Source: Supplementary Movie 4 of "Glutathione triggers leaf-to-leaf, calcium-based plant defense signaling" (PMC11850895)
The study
The authors apply small molecules to a cut leaf, or wound a leaf, of living Arabidopsis plants, image calcium in the whole rosette, and test what glutathione (GSH) and glutamate receptor-like (GLR) genes do in signalling between leaves.

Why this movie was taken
It is one of a set applying the same GSH treatment to plants of different genotypes. This plant is a GCaMP3/glr3.3 mutant, made by CRISPR/Cas9 in plants expressing the cytosolic calcium sensor GCaMP3 (green, brighter when calcium rises). Leaf 1 was cut beforehand and left to recover for about 30 min; then 5 µL of 100 mM GSH was put on the cut edge (white arrow, 0 s). Plants were about 3 weeks old, grown on plates. Single panel, whole plant seen under a fluorescence stereomicroscope, one frame every 2 s; the printed clock runs from 0 to 600 s. No scale bar is visible in the frames shown.

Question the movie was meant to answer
After GSH is added to the cut leaf of this mutant, does calcium change in that leaf or in others, and if so when, where and how strongly?

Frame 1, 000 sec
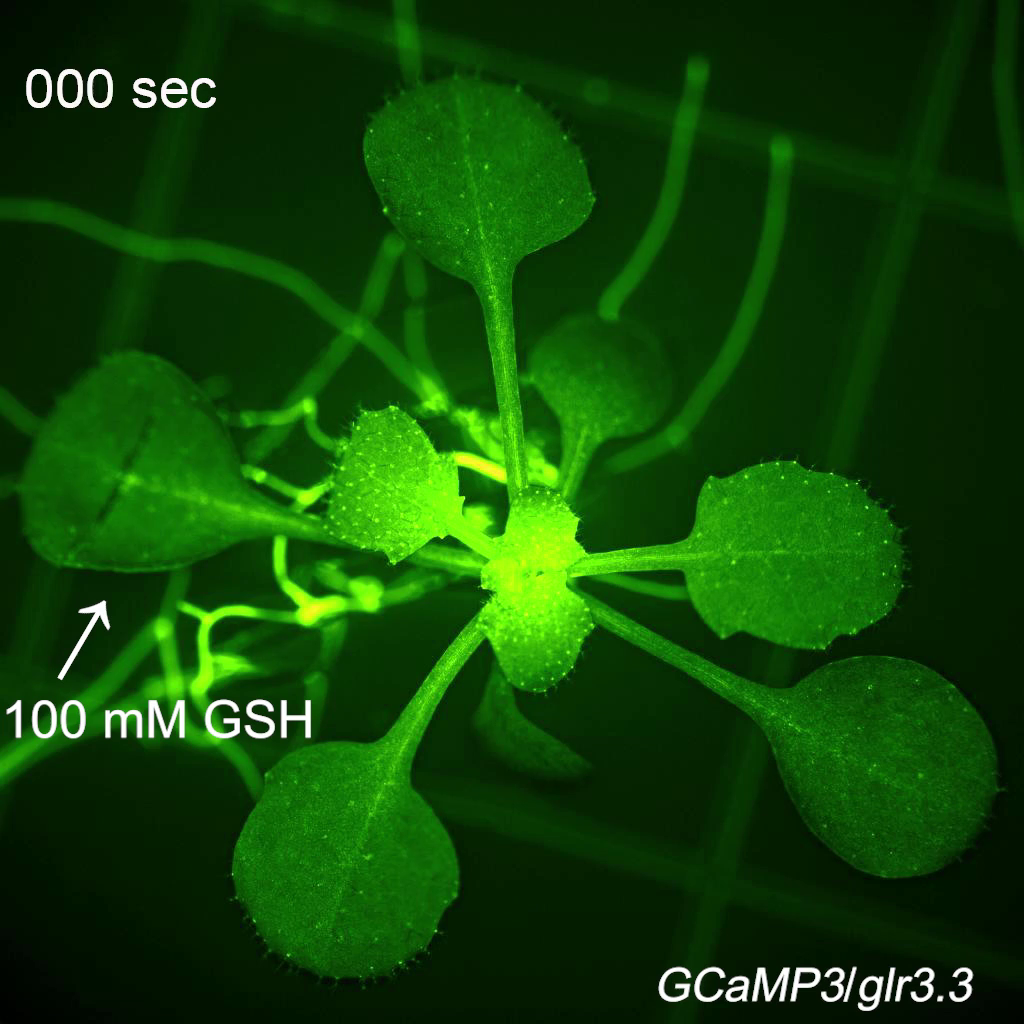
The rosette is a set of leaves joined through their petioles and vascular strands to a short central stem, so a chemical reaching the veins of one leaf can affect the others. In wild-type Arabidopsis, wounding opens calcium entry that depends on GLR channels, and a calcium rise travels along the veins to connected leaves. GLR3.3 was placed mainly in the phloem, though its transcripts also occur in mesophyll and epidermis, and wounded glr3.3 plants keep some calcium response at the wound but lose the travelling wave (PMC9586480). Other work shows that GSH fed into one leaf triggers an electrical signal in another (PMC10828190). Removing GLR3.3 tests whether GSH needs this channel to raise calcium locally, in distant leaves, or both.

The plant appears to be at rest. Leaf 1 carries a cut across its blade and midrib, exposing vein ends and apoplast through which GSH can enter, yet its blade is dim. Its midvein is slightly brighter, most of all beside the cut, perhaps from residual wound calcium or simply sensor-rich vascular cells. The other expanded leaves show similarly low GCaMP3 signal with faint midveins, and none has a bright front or a strongly lit vein network. The young central leaves are brighter, probably because small, cytoplasm-rich cells hold more sensor and overlap, so this is not evidence of higher calcium. Each leaf must be judged against its own baseline.

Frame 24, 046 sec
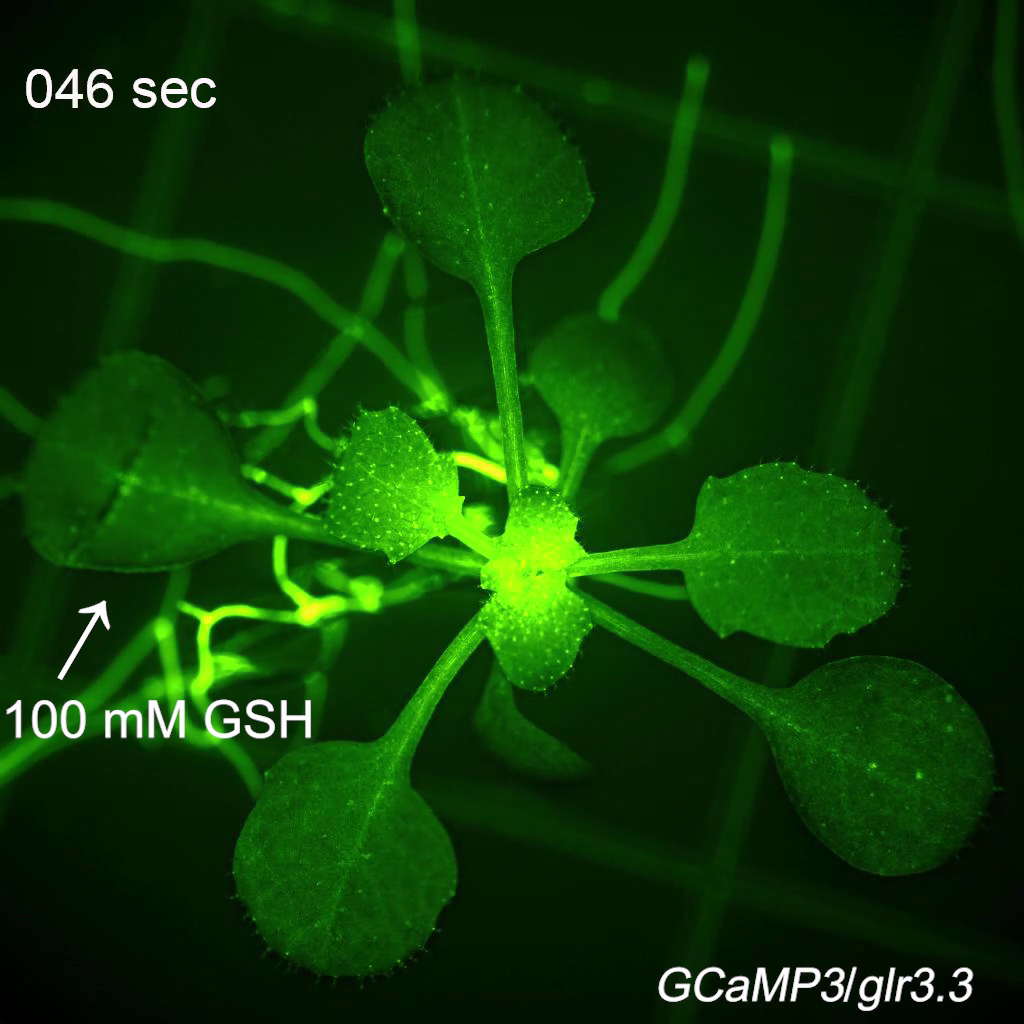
The mutant spends these 46 s untreated: no drop has yet reached leaf 1, so whatever happens here cannot be a response to GSH. Leaf 1's midvein stands out slightly more beside the cut because its blade dims, and nothing travels along its petiole.

The mature blades lose about a fifth to a third of their signal, including those far from leaf 1, while distant roots lose only about a tenth. Green tissue is therefore probably adapting to the excitation light, through falling chlorophyll fluorescence, sensor bleaching or a calcium level settling after the light came on.

From about 34-42 s, however, three uncut leaves begin to reverse this trend at their edges: the mature leaf on the other side of leaf 1, the toothed leaf opposite it and the rounded leaf with bright points. Their margins gain roughly 5-9% on the inner blade by 46 s, in a net-like pattern, which fits a small calcium rise around the marginal veins. A few isolated points on the rounded leaf brighten even earlier, probably at trichome bases. Excitation light, air movement or handling of the plate could be the trigger; the movie does not show which.

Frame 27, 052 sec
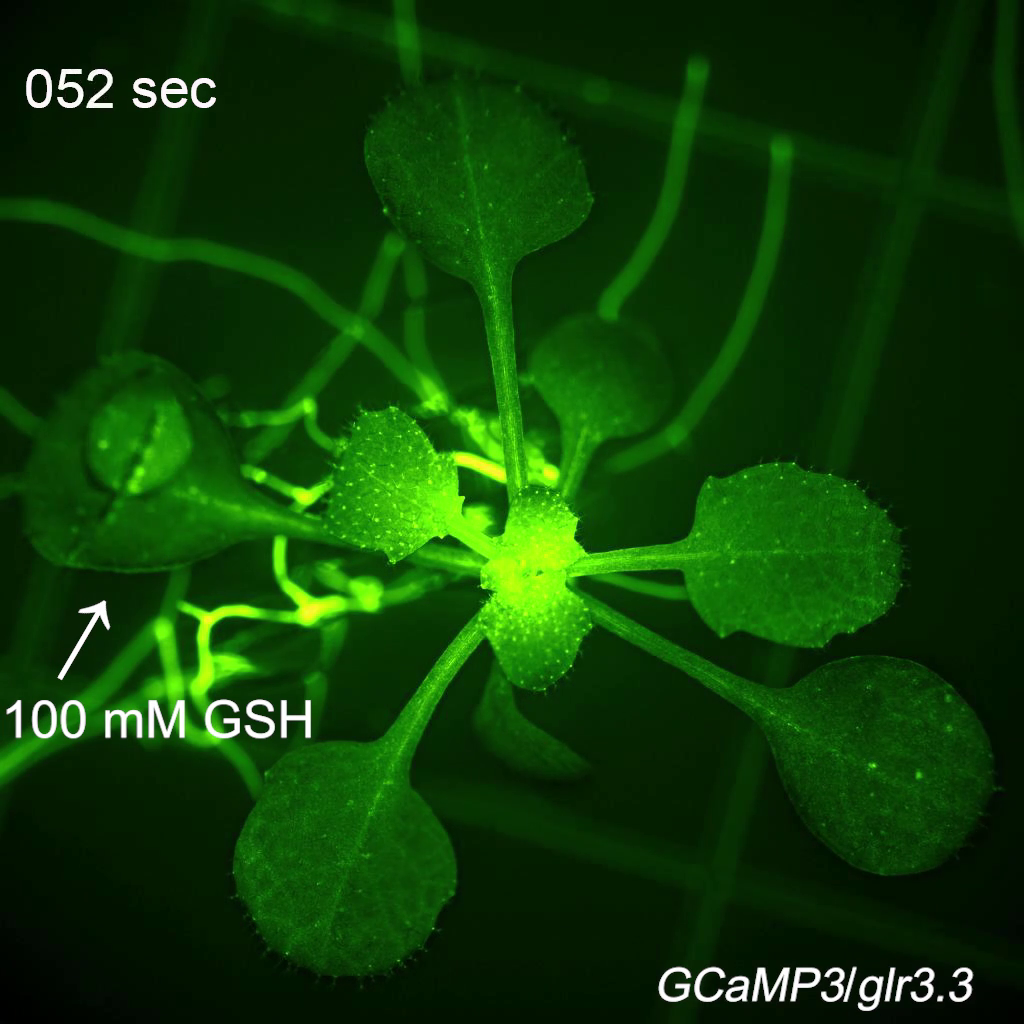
Leaf 1 receives the GSH only now: a droplet lands on the blade at 48-50 s and by 52 s sits as a dome across the cut, reaching the severed midvein. Response times to GSH therefore count from about 50 s on the printed clock, although the movie is labelled as starting at treatment.

From the drop, GSH can probably enter the opened apoplast and cut vein ends, where it could meet any GLR channels still present. Leaf tissue under the drop looks brighter, most of all along the cut near the midvein, but the liquid acts as a lens, so this cannot yet be called a calcium rise. The intense spots at 48 and 50 s are gone within a frame and most likely come from the pipette tip and liquid.

The midvein and petiole beyond the drop show no advancing front. In three uncut leaves the marginal brightening that was already under way before the drop keeps growing, so these leaves are not at baseline. Because it started about 10 s earlier, GSH cannot have begun it, though the touch of the drop could still add to it.

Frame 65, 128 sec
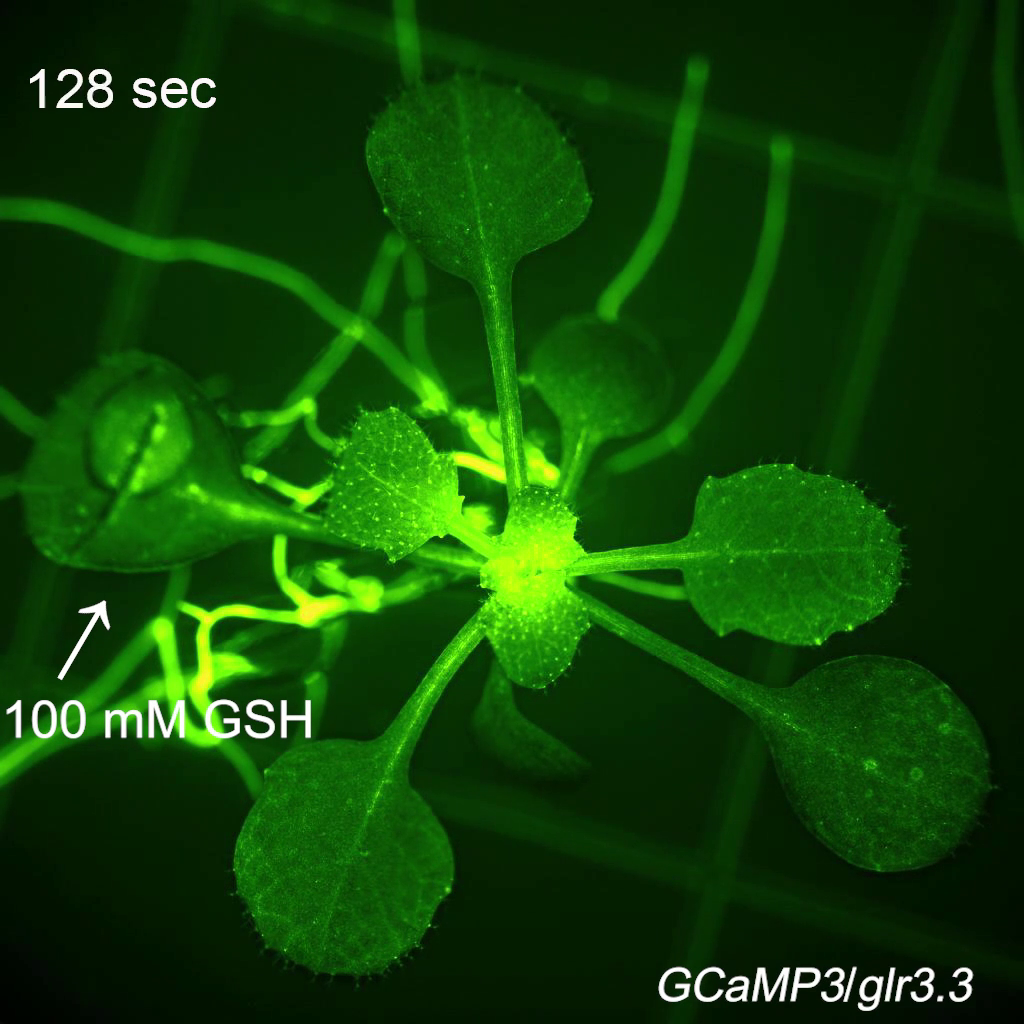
The mutant passes through a brief calcium rise at the margins of its uncut mature leaves, continuing the change that began before the drop. Net-like patches strengthen along the edges of the mature leaf on the other side of leaf 1, the toothed leaf opposite it and the rounded leaf with bright points, and peak at about 88-96 s, where the strongest patches have gained roughly 60-80% on the inner blade. The mature leaf beyond the small toothed leaf joins later, from about 50-70 s, and peaks near 100 s. All are fading by 116-128 s. Since three leaves had started before GSH arrived, the drop is not the initial cause; light, air movement or handling are possible triggers, and entry channels other than GLR3.3 must be able to carry this rise.

The likelier GSH response is in leaf 1: from about 110 s the midvein just beyond the drop brightens, by about 15-30% at 128 s, while the petiole nearer the stem has barely changed. In the wild-type plant of this set, leaf 1 already lights up across its blade within about 10-30 s of GSH, so the mutant's local response looks slow and weak.

The bright points on the rounded leaf widen into small rings, which suits local calcium spread outward from trichome bases, known to follow mechanical stimulation in other work (PMC8904797). They predate GSH.

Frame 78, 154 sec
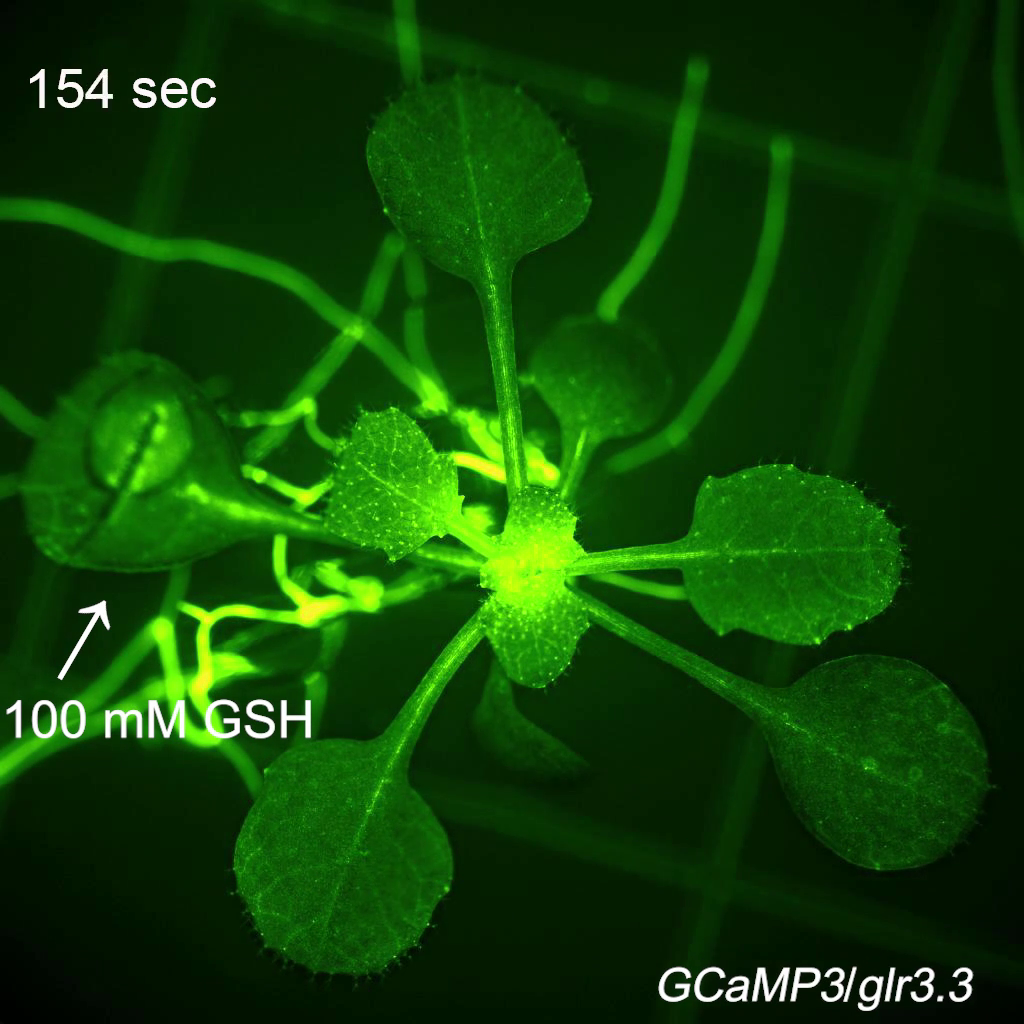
Leaf 1 is now raising calcium along its own midvein, about 100 s after GSH landed. The vein just beyond the drop brightens from about 1.2 to 1.4 times its level at 70-90 s, and a weaker rise of the same kind begins farther along the petiole. The increase is graded, strongest beside the cut, with no sharp front. The place and timing suit GSH, or a compound released by it, moving from the cut vein ends and opening channels other than GLR3.3. Tissue seen through the drop also brightens, but the liquid's optics prevent judging its strength.

The marginal patches in the distant leaves have largely gone and do not return, so that earlier rise was transient; calcium pumps have probably cleared it. In their place, veins in the small toothed leaf beside leaf 1 and in the toothed leaf opposite begin to stand out from the blade. The gain is small but steady, so it may be the start of a vascular response and not only blade dimming.

The rings on the rounded leaf fade, as expected of brief, local calcium release that spread outward a short way and stopped.

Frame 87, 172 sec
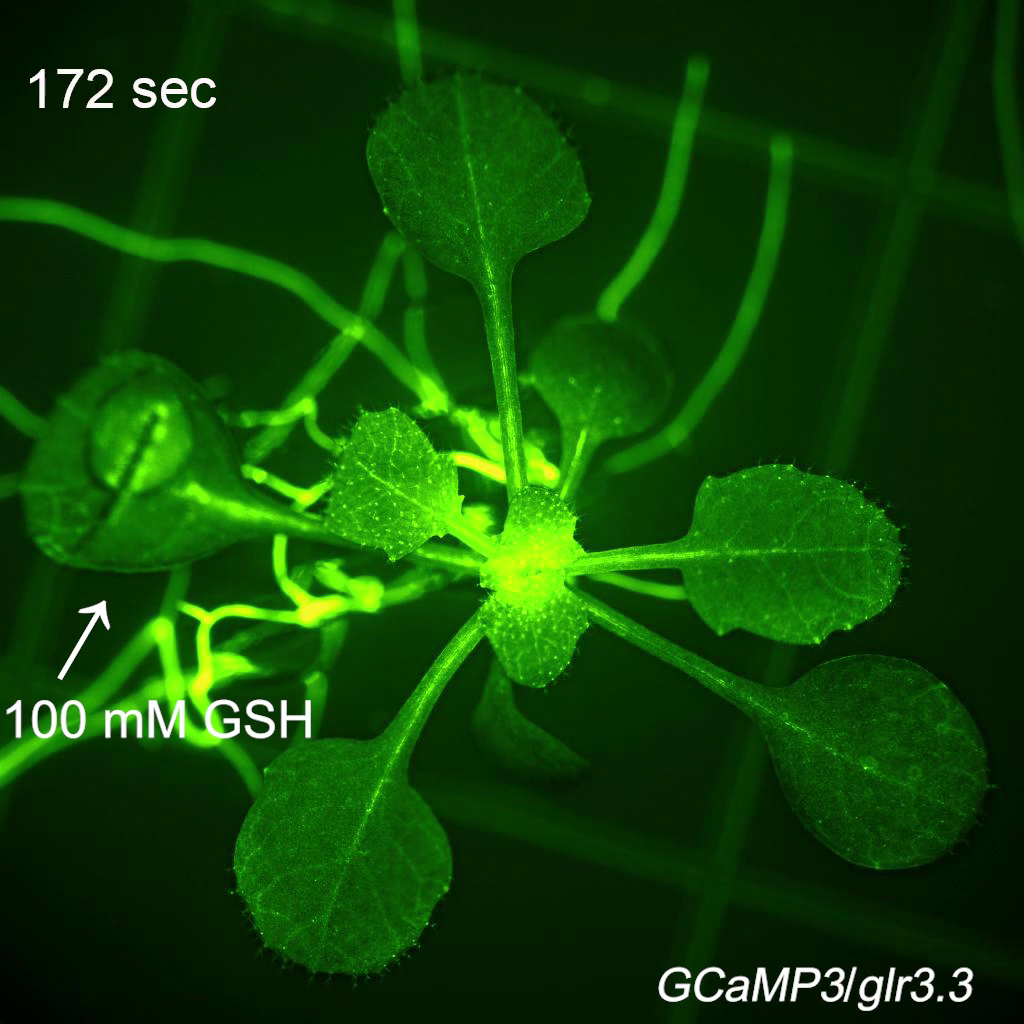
The mutant's leaf 1 keeps raising calcium along its vein, about two minutes after GSH landed, and the rise now reaches down the petiole toward the stem. The midvein just beyond the drop is about 1.5 times its early level, the petiole about 1.2 times and the end nearest the stem about 1.1 times. The signal therefore spreads slowly and weakens with distance, over about a minute. A wound wave in other work usually covers such a distance with a clear front in far less time, so this looks more like gradual delivery of a chemical than an electrical relay.

Veins in the small toothed leaf beside leaf 1, and the midveins of the mature leaves, become steadily clearer against their blades. The changes are too small for a definite response in any one leaf, but they run in the same direction in all of them and the early margin patches do not reappear, so the veins are behaving differently from the blade.

In the wild-type plant of this set, GSH reaches the first distant leaves, margins first, at about 166-180 s. The mutant shows nothing comparable now, which fits a need for GLR3.3 in strong relay, though one plant of each type is a thin comparison.

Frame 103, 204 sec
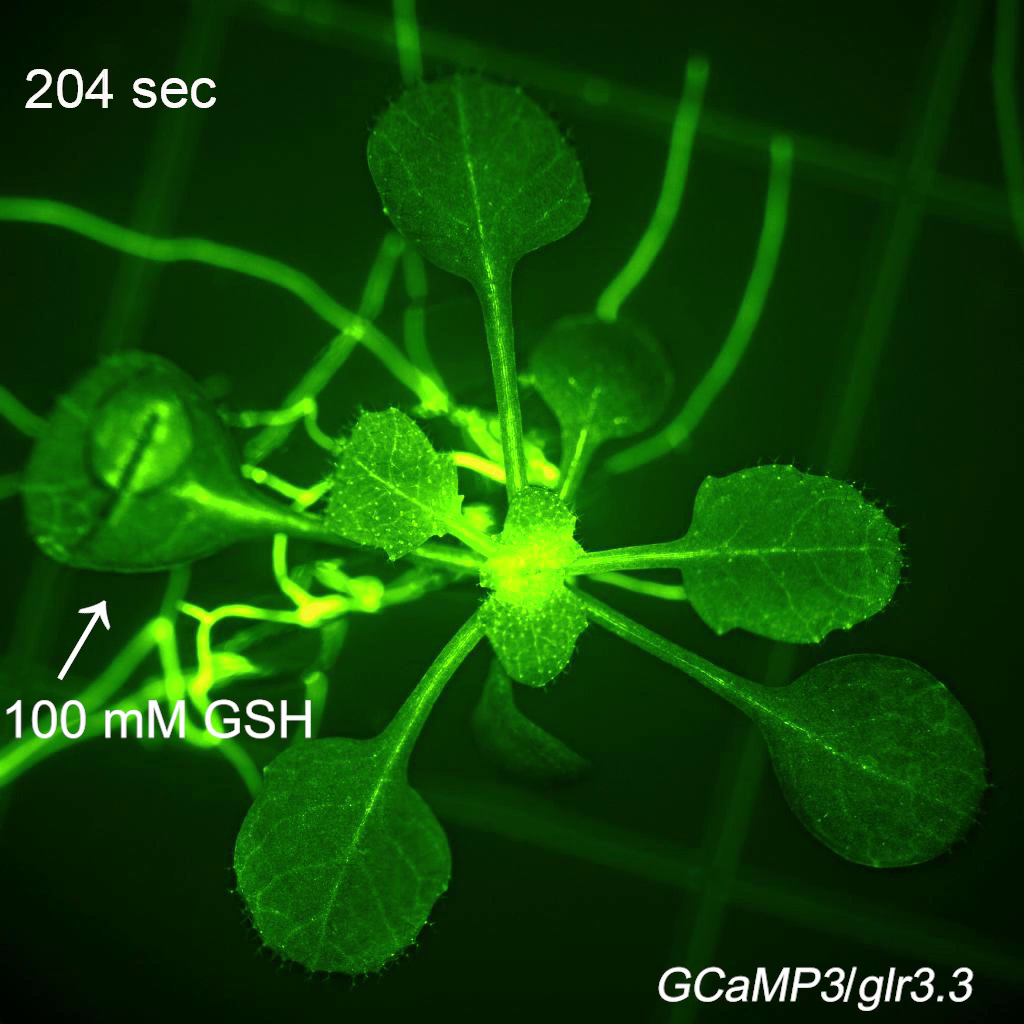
The mutant's veins are rising slowly in several leaves at once, about 150 s after GSH landed. The midvein and first side veins stand out more in the small toothed leaf beside leaf 1, in the toothed leaf opposite, in the rounded leaf with fading rings and in the mature leaf beyond the small toothed leaf. The gap between vein and blade widens by a fifth to a third in this half minute, which blade dimming alone does not explain because the veins themselves gain signal. Remaining channels such as GLR3.6 could admit this calcium, probably in cells next to the vascular strands.

Leaf 1 leads this change: its midvein beyond the drop is about 1.6 times its early level and its petiole continues to brighten toward the stem. The order, first the treated leaf's vein and then veins elsewhere, suits a signal that leaves leaf 1 through the shared vasculature. It advances as a gradient, with no sharp front, so diffusion or slow flow of a substance is more likely than regenerative relay. Calcium carried by cells that were already sensor-rich makes the veins easier to see, but does not account for the increase.

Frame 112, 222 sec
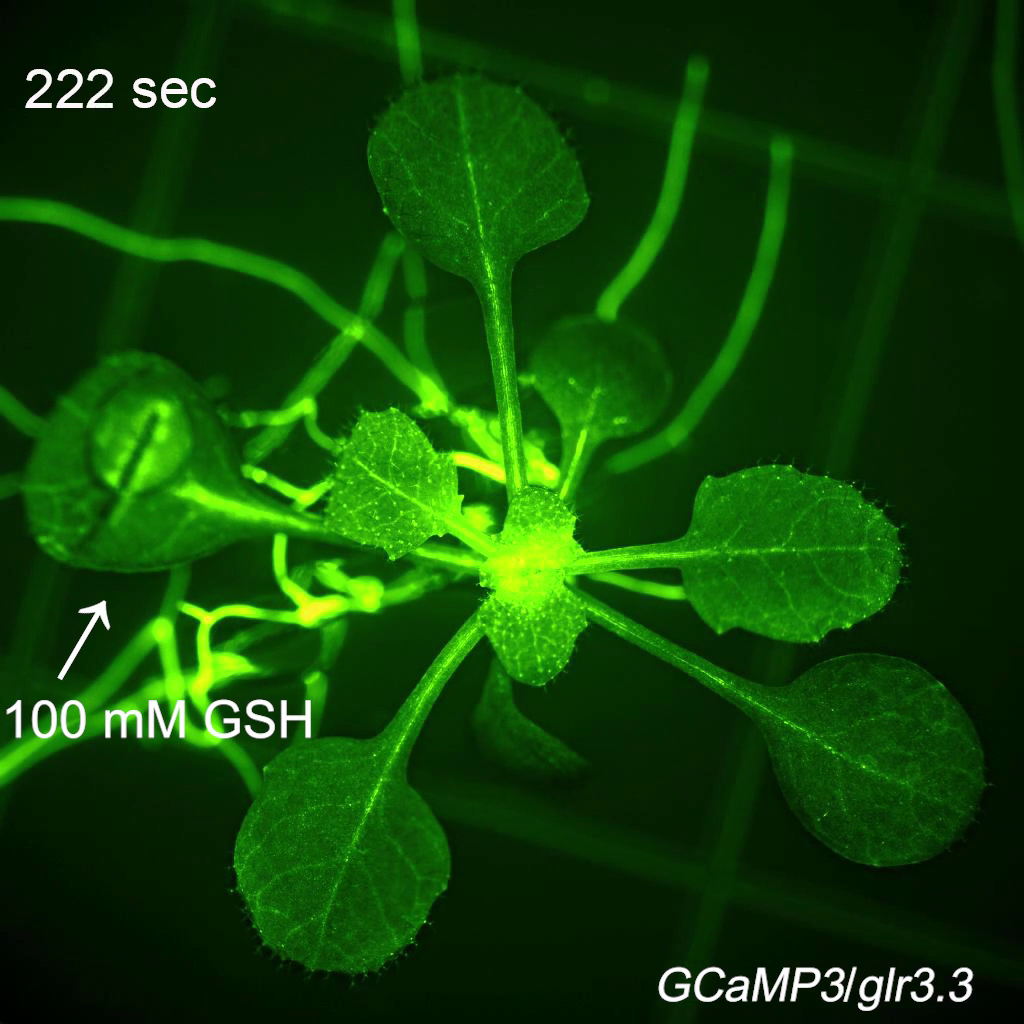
The mutant's slow vascular rise continues over these 18 s without any abrupt event. Veins in the small toothed leaf beside leaf 1 and in the mature leaves gain only slightly on their blades, in line with the pace of the previous minute. The whole image also darkens a little in this interval, roots and background included, so small dimming of the blades has no biological meaning.

Leaf 1 shows the clearest change since treatment: its midvein now forms a broad bright wedge where the side veins join, a side vein nearer the cut has become visible, and the petiole is about 1.4 times its early level close to the blade and 1.3 times close to the stem. The raised calcium has thus reached the base of leaf 1 without ever forming a distinct front. Cells around the main vein probably join as GSH, or a compound it releases, spreads sideways from the xylem or apoplast.

GSH has evidently had time to act on leaf 1, so slow uptake at the cut is becoming a poor reason for the weakness elsewhere. Poor relay without GLR3.3 is a likelier one.

